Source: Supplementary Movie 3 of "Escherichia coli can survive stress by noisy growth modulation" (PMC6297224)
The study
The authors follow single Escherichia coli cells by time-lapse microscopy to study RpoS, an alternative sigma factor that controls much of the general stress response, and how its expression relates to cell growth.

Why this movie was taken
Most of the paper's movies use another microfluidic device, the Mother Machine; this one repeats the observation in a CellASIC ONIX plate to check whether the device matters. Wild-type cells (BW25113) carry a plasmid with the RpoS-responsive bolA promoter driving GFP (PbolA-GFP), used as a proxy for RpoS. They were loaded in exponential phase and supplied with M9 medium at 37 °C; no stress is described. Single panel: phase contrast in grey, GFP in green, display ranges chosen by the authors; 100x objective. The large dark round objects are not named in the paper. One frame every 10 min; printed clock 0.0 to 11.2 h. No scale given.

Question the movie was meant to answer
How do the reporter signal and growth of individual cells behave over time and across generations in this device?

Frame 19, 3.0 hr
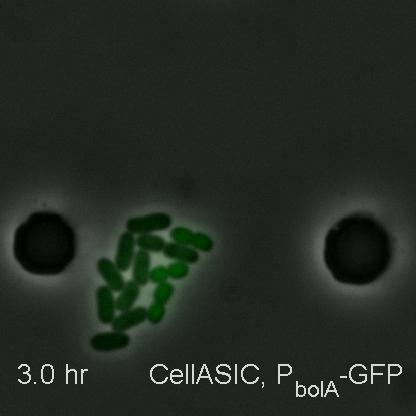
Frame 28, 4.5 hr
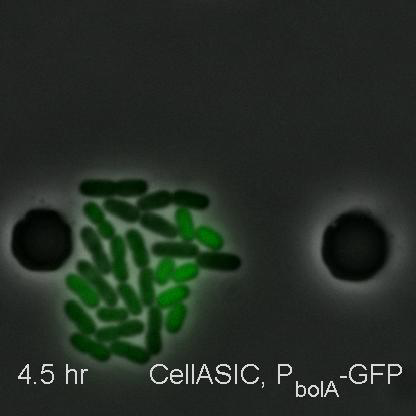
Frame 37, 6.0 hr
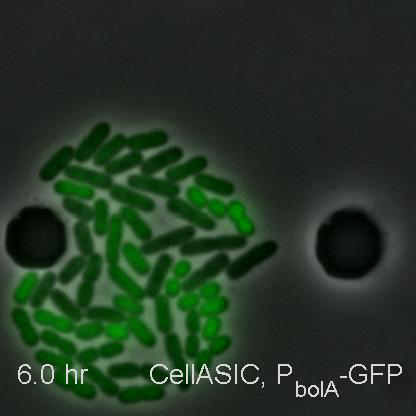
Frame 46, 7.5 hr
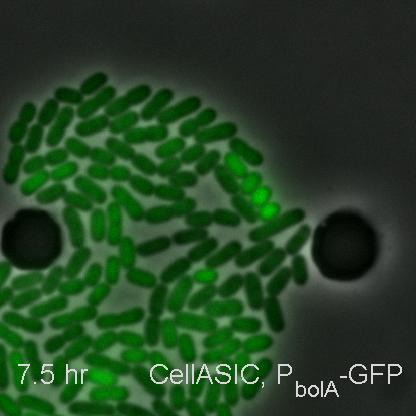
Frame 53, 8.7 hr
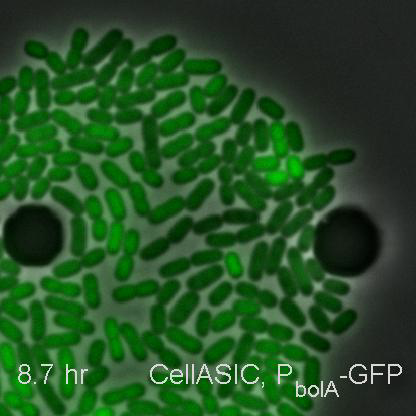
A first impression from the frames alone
High-reporter cells septate at lengths close to, or below, those of newborn dim cells. Seen: bright cells constrict near 3.0, 5.0 to 6.0 and 9.3 h after little lengthening, leaving almost round daughters, while adjacent dim cells grow several times longer before septation. Known: slow growth reduces E. coli size, and bolA and ftsQAZ both have growth-rate-dependent 'gearbox' promoters linked to RpoS. Inference: besides slow growth, the high state may raise division proteins relative to cell mass, so septation is less inhibited than elongation. That would be a reductive division programme inside a fed colony. BolA's own effect on shape is an alternative.

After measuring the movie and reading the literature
Bright stress-reporter cells are short because they grow slowly
In this one colony, cells with a bright stress-response reporter are born and divide shorter than dim ones, but they divide at the length their slow growth predicts, so no special early-division programme is needed.

What would decide the proposed mechanism cannot be run here: no mutants, no division-protein imaging, no cells slowed by poorer medium. What can be tested is whether bright cells divide at a smaller size than their growth rate predicts. They do not.

The size difference is real. I segmented cells from phase, independent of GFP, and tracked 110 complete cycles, 99 of them born after frame 11. The six brightest are born at 23 px and divide at 37; the dimmest 31 are born at 34 and divide at 47 (20). A bright cell near 9.3 h divides at about 28 px into stubby daughters (35). But only 2 of 14 bright cells divide below the median dim newborn, dim cells are about 1.3-fold longer at division rather than several-fold, and added length is equal (15.2 vs 13.7 px) (20). Bright cells start small and take 2.3 h instead of 1.0 h.

On the line relating division length to growth rate, fitted to non-bright cells, 14 bright cycles scatter evenly: 8 below, 6 above, mean residual -0.2 px. Allowing for birth length, 11 of 14 add more length than predicted, the reverse of early division (38). Including the mother's growth rate reduces the reporter's effect on division length from t=-4.8 to -1.7 (23). Some very bright cells barely grow and also do not divide (22, 35).

Several measurements go the other way. Reporter still predicts birth length after mother growth (t=-5.9, 23), and division length when own growth is the only covariate (t=-4.7, 20). Slow dim cells are somewhat longer than slow bright ones, but number 4 against 7 (38). The six brightest are wider than average (20), though depth in the colony accounts for width (38). The agar-pad movie shows only a weak trend, significant in 2 of 6 frames (28).

The source paper calls this lineage slow-growing with high RpoS (13). It does not discuss size, but Supplementary Fig. 4a plots it: mother-cell lengths fall in slow, high-RpoS phases, and division at peak reporter is no shorter than at moderate reporter (24). Dependence of added size on single-cell growth rate, with memory between generations, is published (37), as are smaller slow-growing cells (33).

I therefore favour, at about 88%, ordinary growth-dependent size control in lineages that stay slow for generations, with the reporter marking that history. This is inference from 14 bright cycles in 5 sublineages of one microcolony, where growth and added length share noise. RpoS acting on division itself is untested, and nothing measured here requires it.

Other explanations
1. RpoS/gearbox reductive division, septation spared relative to elongation (about 5%). For: residual GFP effect on birth length (23) and at matched growth in the dim class (20); bolA is growth-rate regulated and a known morphogene (34). Against: bright cells on the growth line, and adding more rather than less (38); bright stalled cells do not divide (22, 35); no shortening at peak reporter in the authors' trace (24). Untested: division proteins, mutants.
2. BolA rounding (about 3%). For: overexpression makes cells spherical (34); the six brightest have the lowest length/width (20). Against: no width effect of GFP once depth in the colony is included (38). BolA was not measured.
3. Reverse causation (compatible with the best explanation): slow cells dilute GFP less, so brightness follows slow growth. The paper corrects for dilution by computing promoter activity and still finds pulses (9, 24).
4. Segmentation or display artefact (about 2%). For: outlines depend on depth in the colony (38). Against: phase-only outlines, unsaturated GFP (2, 23), daughters visibly separate (1, 21), and GFP on added length unchanged with depth included (t=1.4) (38).
5. Position at the edge or pillar (about 2%). Bright and dim cells sit side by side (1); at the edge 4 bright cells divide at 35.0 and 14 dim at 44.3, inside 10 at 40.9 and 17 at 50.2 (38), so position alone does not explain it.

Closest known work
Nearest: PMC6297224 (source, opened): same reporter, slow growth with high RpoS, length traces plotted but size not discussed; traces are from the Mother Machine.
PMC6077223 (opened, 37): single E. coli cells fit a near-adder only if added size depends on single-cell growth rate, with inter-generation growth correlation; no RpoS.
PMC11137094 (opened, 33): slow-growing E. coli in poor media are smaller and sizer-like; whole populations rather than rare slow lineages.
PMC10051749 (review, opened, 34): BolA overexpression gives spherical cells; cited work links sigma S to bolA and stationary morphology; different condition.
PMC3723540 (abstract only, 30): slow-growing cells are smaller; OpgH-FtsZ.
PMC11796413 (abstract only, 32): ppGpp and polyphosphate affect division.
What is left as new: only the count that bright cells lie on the colony's division-length/growth line in this movie. Searches 26, 27, 30-32 found no other paper on division size in spontaneous RpoS pulses.

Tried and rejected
The first three segmentations dropped or merged cells (5, 8, 11). The first tracking run returned nothing (16) and two runs hit scripting errors (17, 18) before cycles were built (19). The first agar-pad measurement (rho up to +0.81) counted background specks as cells and was redone with a colony mask (25, 28). Snapshot length-GFP correlation in the main movie fades from -0.89 (frame 18) to -0.14 (frame 50) and is not significant at frames 14, 22 and 50 (23), so whole cycles were used. My first reading that width is unrelated to GFP missed the wider top six; rechecked with colony depth (38). Mother Machine movie not segmented.

